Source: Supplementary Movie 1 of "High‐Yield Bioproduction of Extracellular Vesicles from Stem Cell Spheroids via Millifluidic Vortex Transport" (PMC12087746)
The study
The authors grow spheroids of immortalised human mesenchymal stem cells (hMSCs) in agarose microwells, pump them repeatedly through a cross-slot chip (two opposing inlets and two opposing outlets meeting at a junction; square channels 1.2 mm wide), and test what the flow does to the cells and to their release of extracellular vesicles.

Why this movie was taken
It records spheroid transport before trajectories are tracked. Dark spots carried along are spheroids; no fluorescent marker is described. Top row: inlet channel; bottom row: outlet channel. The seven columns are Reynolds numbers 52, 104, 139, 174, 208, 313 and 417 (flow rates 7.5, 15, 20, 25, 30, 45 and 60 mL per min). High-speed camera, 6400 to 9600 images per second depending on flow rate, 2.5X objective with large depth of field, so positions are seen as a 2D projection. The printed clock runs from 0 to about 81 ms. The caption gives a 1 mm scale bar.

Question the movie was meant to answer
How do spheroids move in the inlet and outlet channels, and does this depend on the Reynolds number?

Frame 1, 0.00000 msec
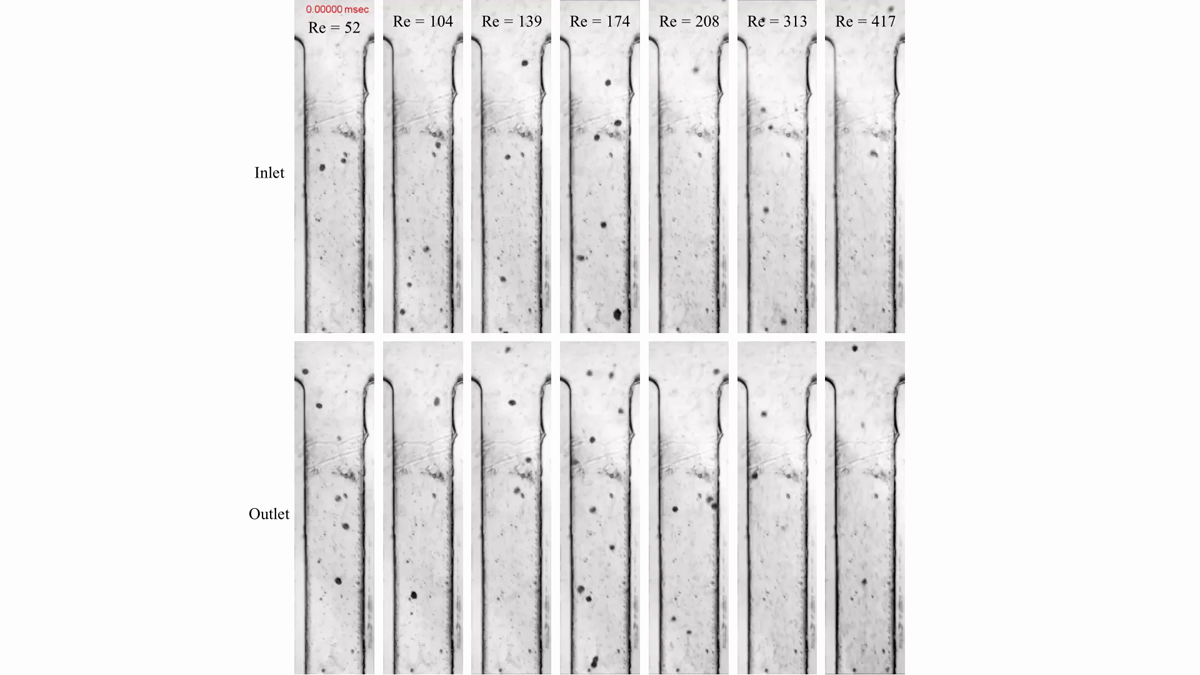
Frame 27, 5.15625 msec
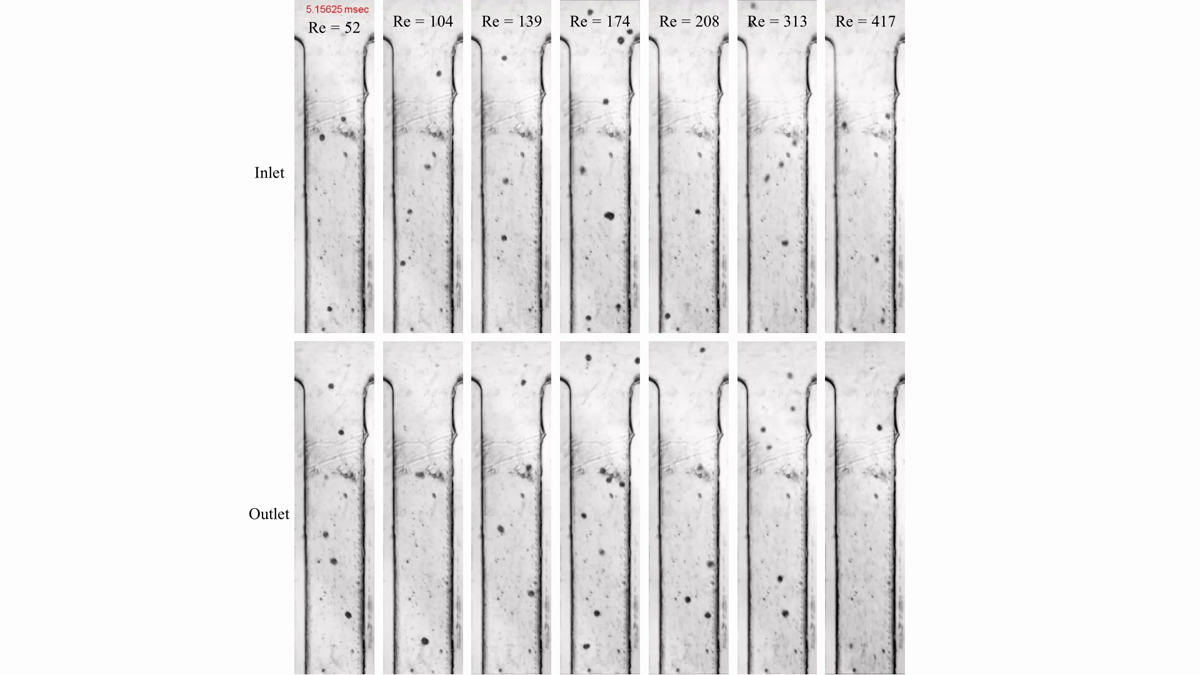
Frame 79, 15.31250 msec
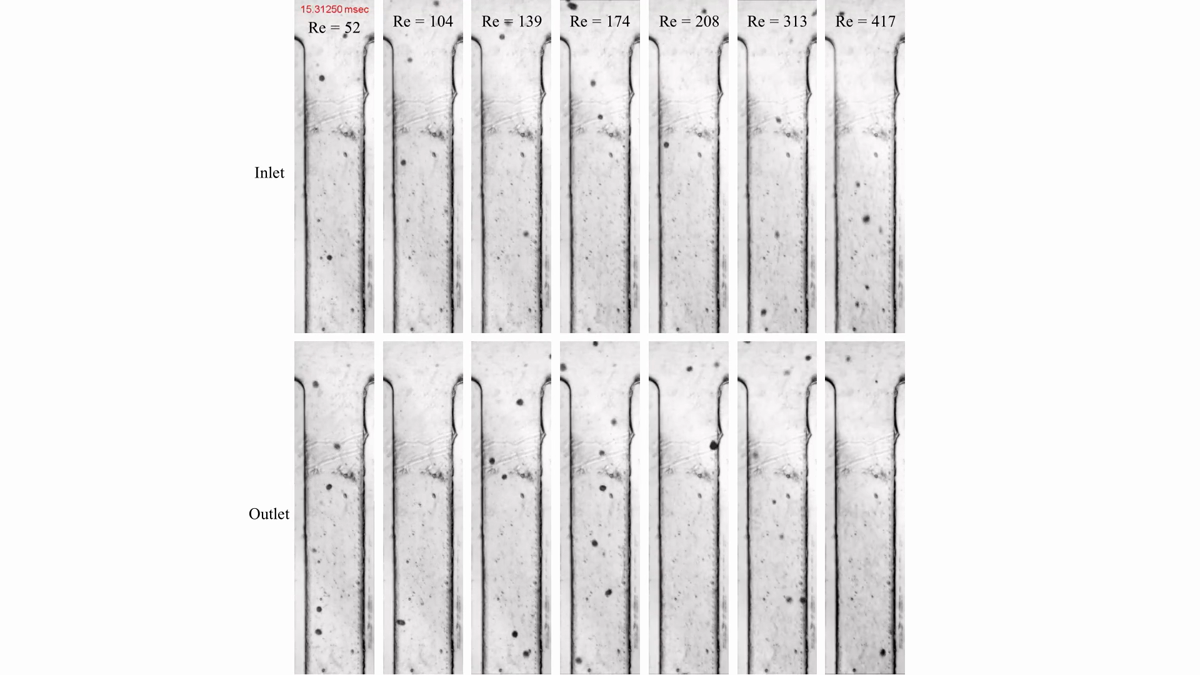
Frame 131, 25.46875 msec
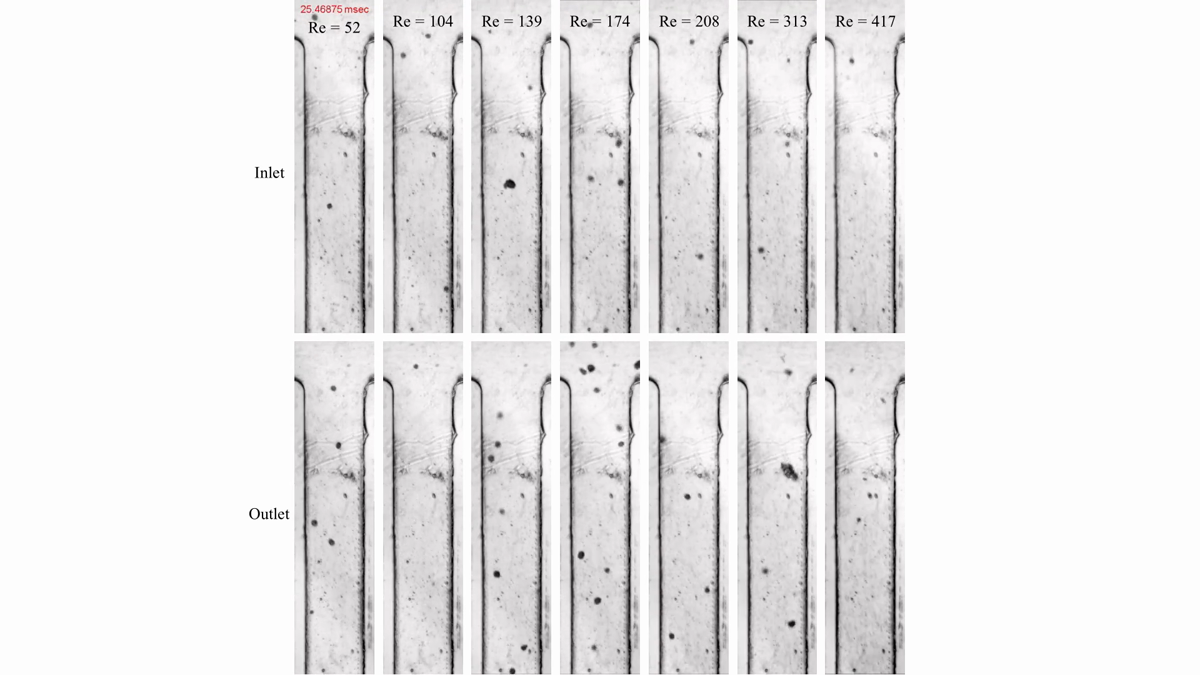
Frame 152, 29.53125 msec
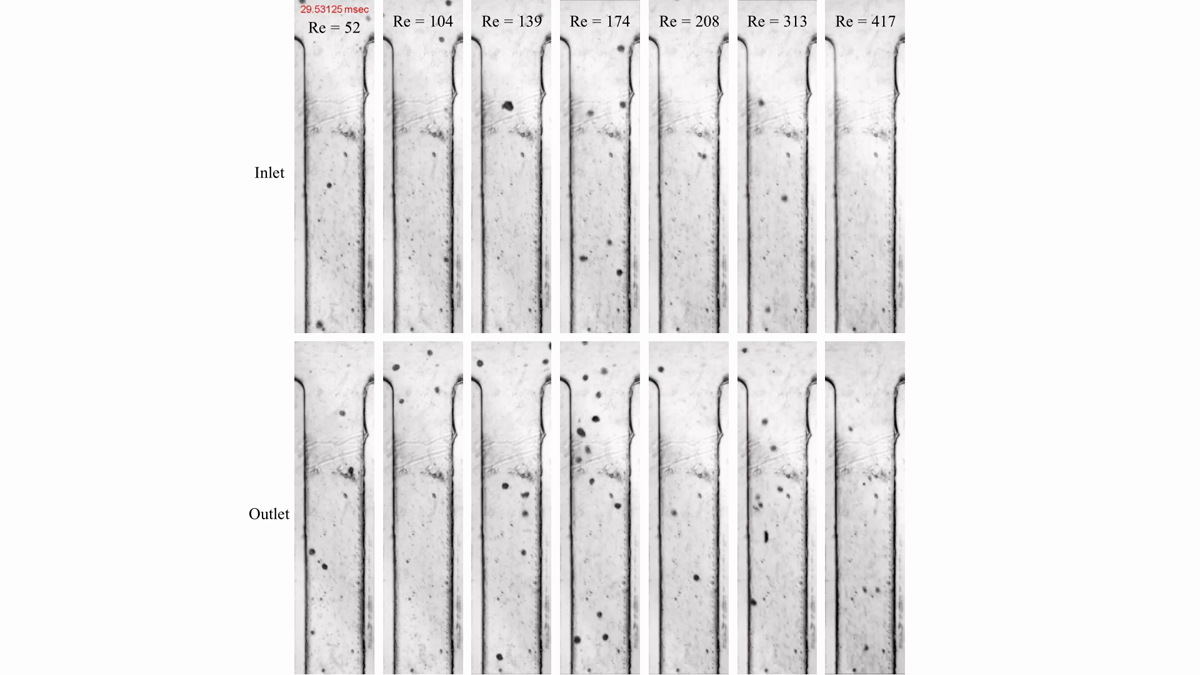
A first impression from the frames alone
Spheroids follow helical paths in the outlets but not in the inlets, already at the lowest flow. Seen: outlet spheroids cross up to nearly the whole channel and turn back at every Re, while inlet spheroids drift at most about 0.1 mm per mm travelled. In nearly all outlet tracks followed both ways, the outline is sharper in one crossing direction, so depth changes with direction as on a helix. Known: square cross-slots can form an axial spiral vortex by symmetry breaking at moderate Re. Inference: the outlet, not only the stretching point, sets much of the mechanical dose, because cells alternate between core and wall every few milliseconds. No onset is seen, so even Re 52 is not a swirl-free control.

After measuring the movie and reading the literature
Spheroids corkscrew in outlets, as paper reports
Cell spheroids travel nearly straight in the inlet channels and corkscrew in the outlet channels from the lowest flow tested, as the paper itself says; a small unreported extra, not proven here, is that the corkscrew may turn in opposite directions in different recordings.

Spheroids pumped through the chip go nearly straight in the inlets and corkscrew in the outlets. Three things cannot be tested here: true 3D position, flow below Re 52, and spheroids filmed in a straight channel.

I rebuilt the movie's time base, because about one step in four skips a camera frame; it matches all 14 printed times checked. Turning points appear in 101 of 171 outlet tracks and 2 of 138 inlet tracks, both at Re 417. Outlet median lateral ranges are 0.53-0.76 mm against 0.02-0.20 mm in the inlets. Swings are seen in all seven outlet panels.

Depth is an inference from blur. Of 119 two-way tracks at Re 52-313, 101 follow their panel's majority for which crossing direction is sharper, and 18 do not. The difference survives comparing left- and right-movers at the same place (28/28 bins at Re 52, 36/41 at Re 104) and a time-shift null, but Re 313 passes barely and Re 417 shows no usable depth cue. At Re 52 and 104 sharpness follows lateral velocity and not position, as on a helix.

None of the main finding is new. The paper states that symmetry breaks near Re 40, that a single spiral vortex forms in the outlets, and that spheroids at Re 52 and 104 follow spirals while inlet tracks are straight. It draws or plots this in Figures 2, S1 and S4 and the graphical abstract. It also argues that the outlet vortex drives vesicle release, with a straight-channel control. The cause is taken from the paper; the movie does not test it. The reader's further inferences need trimming: swinging in projection does not show movement between core and wall; at Re 52 a half turn takes about 10 ms; the dose is not measured; and the paper does not use Re 52 as a control.

One by-product is not in the paper. Rightward movers are sharper at Re 52 and 104 (19/19 tracks), leftward movers at Re 139 and 174 (48/53). Re 208 leans to the first group but is marginal (p = 0.057). The vortex may take either hand from run to run, which a simulation paper says is expected (PMC10372015). A change of focal side would give the same sign flip. Background dust looks about equally sharp, but my positive control shows the spot test is weak: a full pixel of blur moves it only 4-5%, and another measure falls at Re 174 and 208. I put the change of hand at about 60%, from four clear recordings, and of minor interest. The other movie is a wound assay and cannot test it.

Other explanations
1. In-plane wobble or drift without depth change (about 3% at Re 52-208; open at Re 417). Against: position-matched sharpness differs by crossing direction.
2. Uneven lighting, dust or motion blur faking the depth cue (about 4%). Against: matched bins, and the sign reverses between panels of the same field.
3. For the sign reversal only: focus moved to the other side of the channel between recordings (about 30%; not excluded). Against: background dust looks alike. Outlet Laplacian variance is 7.99 at Re 52, 8.45 at 104, 7.06 at 139, and 30 dust spots per row have median sharpness within 4% of Re 52. For: the positive control shows the spot test is weak, since 1 px of blur changes it only 4-5%; Laplacian variance falls to 6.40 at Re 174 and 6.10 at Re 208, where 0.5 px blur would give 5.18; spot rank agreement falls to 0.74 (outlet) and 0.51 (inlet) at Re 208.
4. Mirrored panels or different playback rates. Mirroring is excluded by identical walls and dust. Inlet speed scales with Re and is close to Figure S3.

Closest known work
PMC12087746 (source; opened) is nearest: same observation, mechanism and outlet-dose argument. It lacks the blur-based depth cue and the hand of rotation.
PMC10372015 (opened): simulation of one rigid sphere in a cross-slot at Re 120, height/width 0.6. Same: spiral trajectories along the outlet, damped and lengthening downstream; it cites earlier work that left- and right-handed vortices arise with equal probability. Differs: simulation, rectangular section, one Re, one imposed hand, no cells.
Left as new: only a possible change of hand between recordings, of a kind already known. The original square cross-slot flow papers were not found in the searches.

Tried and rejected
The first tracker ignored dropped frames and lost most fast tracks; replaced after decoding clock skips.
An apparent downward-moving spheroid at the Re 104 inlet mouth was not pursued.
A mid-movie hand reversal at Re 313 (positive tracks clustered at 38-56 ms) is mixed with negative ones; not claimed.
Pitch versus Re: too few full periods.
Individual dust-spot focus test with 7 spots and then 30 per row: too insensitive to blur to exclude a focus change.

